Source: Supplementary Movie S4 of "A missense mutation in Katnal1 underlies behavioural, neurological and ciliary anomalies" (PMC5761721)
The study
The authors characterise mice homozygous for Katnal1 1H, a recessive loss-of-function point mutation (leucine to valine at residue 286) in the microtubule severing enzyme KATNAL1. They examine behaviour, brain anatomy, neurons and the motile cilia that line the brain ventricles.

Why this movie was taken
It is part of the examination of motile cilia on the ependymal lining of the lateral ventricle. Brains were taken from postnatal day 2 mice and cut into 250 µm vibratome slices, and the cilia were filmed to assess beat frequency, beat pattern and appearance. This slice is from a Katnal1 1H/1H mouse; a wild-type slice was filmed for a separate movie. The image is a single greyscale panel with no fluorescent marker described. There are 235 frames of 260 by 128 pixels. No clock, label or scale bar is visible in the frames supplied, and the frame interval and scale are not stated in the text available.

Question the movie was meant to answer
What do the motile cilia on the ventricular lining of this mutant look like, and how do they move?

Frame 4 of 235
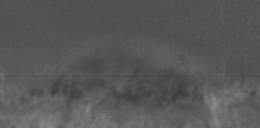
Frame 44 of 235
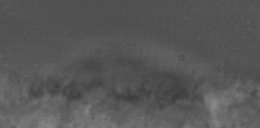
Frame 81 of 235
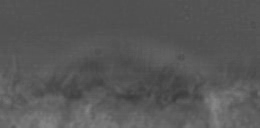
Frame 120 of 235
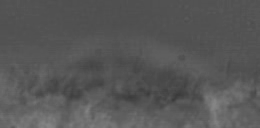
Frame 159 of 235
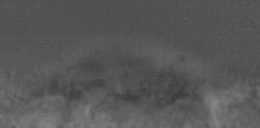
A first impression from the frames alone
Cilia on one short stretch of mutant wall keep separate beat periods, about 16.5, 19, 23 and 26 frames. Repeated passages of individual shafts, tracked in the earlier notes, give at least three clearly different rhythms that persist through the movie. The ratio of slowest to fastest is about 1.6, and the two slow patches sit together at the end away from the notch. All share one slice, bath and temperature, so a global condition cannot explain the spread. Neighbouring multiciliated cells need not be synchronised, especially at postnatal day 2, so immaturity is a strong alternative. Local differences in axoneme or dynein composition, possibly sharpened by loss of KATNAL1 severing, are a guess. A mean beat frequency per slice would hide this heterogeneity.

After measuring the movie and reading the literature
Neighbouring brain cilia patches beat at different rates
Along one short stretch of a newborn mutant mouse's brain-ventricle lining, neighbouring patches of cilia keep different beat rates, and the one normal-mouse movie is also patchy, so there is no evidence here that the mutation causes it.

The tests that would tie this to the mutation could not be run: there is one mutant field and one wild-type field, and the wild-type movie is probably undersampled. What follows is about the pattern, not its cause.

The cilia along this stretch of mutant ventricle do not share one beat. After correcting for small stage movements, five of five chosen patches kept their rhythm through both halves of the movie: about 22.7 frames per beat at the far-left end, 26.3 in the tuft beside it, 16.5 in the middle, 22.4 in the dark patch and 19.3 beyond the notch. Across the wall, 13 of 16 windows agreed between halves, against about four expected by chance. The reader's numbers and 1.6-fold spread hold. The claim that slow patches sit only at one end does not, because the dark patch is slow too.

Some measurements speak for caution. Bare tissue carries weak rhythms near 18 and 27 frames from vibration, and a severe clean-up left only the 16.5 and 19-frame patches fully stable. I therefore treat those two rates as secure, a slower 22-26-frame class as well supported, and the split between 22.5 and 26 as uncertain.

Is it special to the mutant? The wild-type movie is patchy as well. Eight of its 25 windows hold one frequency in the whole movie and both halves, at four different apparent rates; 10 of 25 agree between halves against two expected, and its control strip shows 1 of 26. Fifteen windows were not stable. In kind, this meets the reader's own condition for a normal feature. In size it cannot be tested, since adjacent wild-type frames are nearly uncorrelated.

Movie S2 shows the same field as S4, so it is not another slice. I first thought one time-step ratio linked the two recordings patch by patch. A permutation test did not support that (p=0.67), and I withdraw it.

The likeliest explanation is ordinary patchiness: each cell or small group has its own rate and is not locked to its neighbours. That mechanism is inferred; cell borders are not visible. The nearest paper I opened describes stable frequency patches in zebrafish nose and adult brain, and variable beat frequency across mouse lateral ventricle is reported. Katnal1's own paper plots only mean frequency and percent dyskinesia, and says scattered abnormal cilia beat more slowly. Its three supplementary figures are not about cilia. A wider spread caused by KATNAL1 loss stays possible at about 8%; calibrated frequency maps from several slices of each genotype would decide.

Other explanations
1. KATNAL1 loss widens the spread beyond wild type: about 8%. For: the paper says scattered abnormal cilia always beat more slowly. Against: the wild-type movie is patchy too. Undecided: one field per genotype, frame rates unknown.
2. P2 immaturity: a version of the best explanation; no adult movie, so untested.
3. Extremely long cilia make the slow patches: about 10%. Against: the reader's long shaft is in the fastest patch (16.5 frames). Cilia lengths were not measured.
4. Vibration, flicker or codec create the patches: about 5% for all of it, about 20% that it distorts the 26-frame value. For: tissue has rhythms near 27 and 18 frames and a brightness line at 0.038. Against: 5 of 5 boxes survive jitter correction with 4-7 times more amplitude than tissue.
5. Harmonics counted as separate rates: about 2%; ratios 1.16-1.59 are not harmonic in S4.
6. Global temperature or bath cannot explain differences inside one field; local damage from cutting is not excluded.

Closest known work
Nearest: PMC9940908 (passages opened), zebrafish nose and adult brain tela choroidea: stable local frequency patches, cells sharing their patch's rate, no global synchrony. Differs: fish, wild type, calibrated maps.
PMC11870595 (opened): CBF varies across the field in mouse lateral ventricle; differs: whole-mount, nNOS.
PMC5651853 (opened): lateral-ventricle cilia in three frequency classes by region; coarser scale.
PMC3607980 (opened): per-region CBF charts in rat ependyma.
PMC3555703 (opened): four places measured per ependymal edge, with variance components; its result for place was not read.
PMC9178357 (opened): ependymal CBF is impaired in 60 and 30 fps movies.
PMC8490363 (katanin and central pair): abstract only.
Left as new: only that such patches can be measured in one Katnal1 1H/1H P2 field.

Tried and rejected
Withdrawn from my first report: that one time-step ratio of 14.06 links S4 and S2 patch by patch. The fit to four hand-picked peaks looked good, but without peak picking the true box assignment did no better than permuted ones (p=0.67 with five boxes, 0.75 with four; best ratio 12.6, not 14.06), and the dark-patch box had low power at its predicted frequency. So persistence of relative rates between recordings is not shown. The registration of S2 on S4 (0.943, wild-type 0.40 or less) stands.
Also rejected: a 2.25-fold subsample; S2 sharing frames with S4 (maximum correlation 0.25); pixel-wise peak maps, which mix harmonics; numerical wild-type/mutant spread comparison. The 26-frame labels at x 80-100 and 208-216 in a check are not counted: after jitter correction x 80 reads 16.4. The 12-component tissue regression may remove real signal, since it took 23% of ciliary-band variance, but its result is reported as adverse.

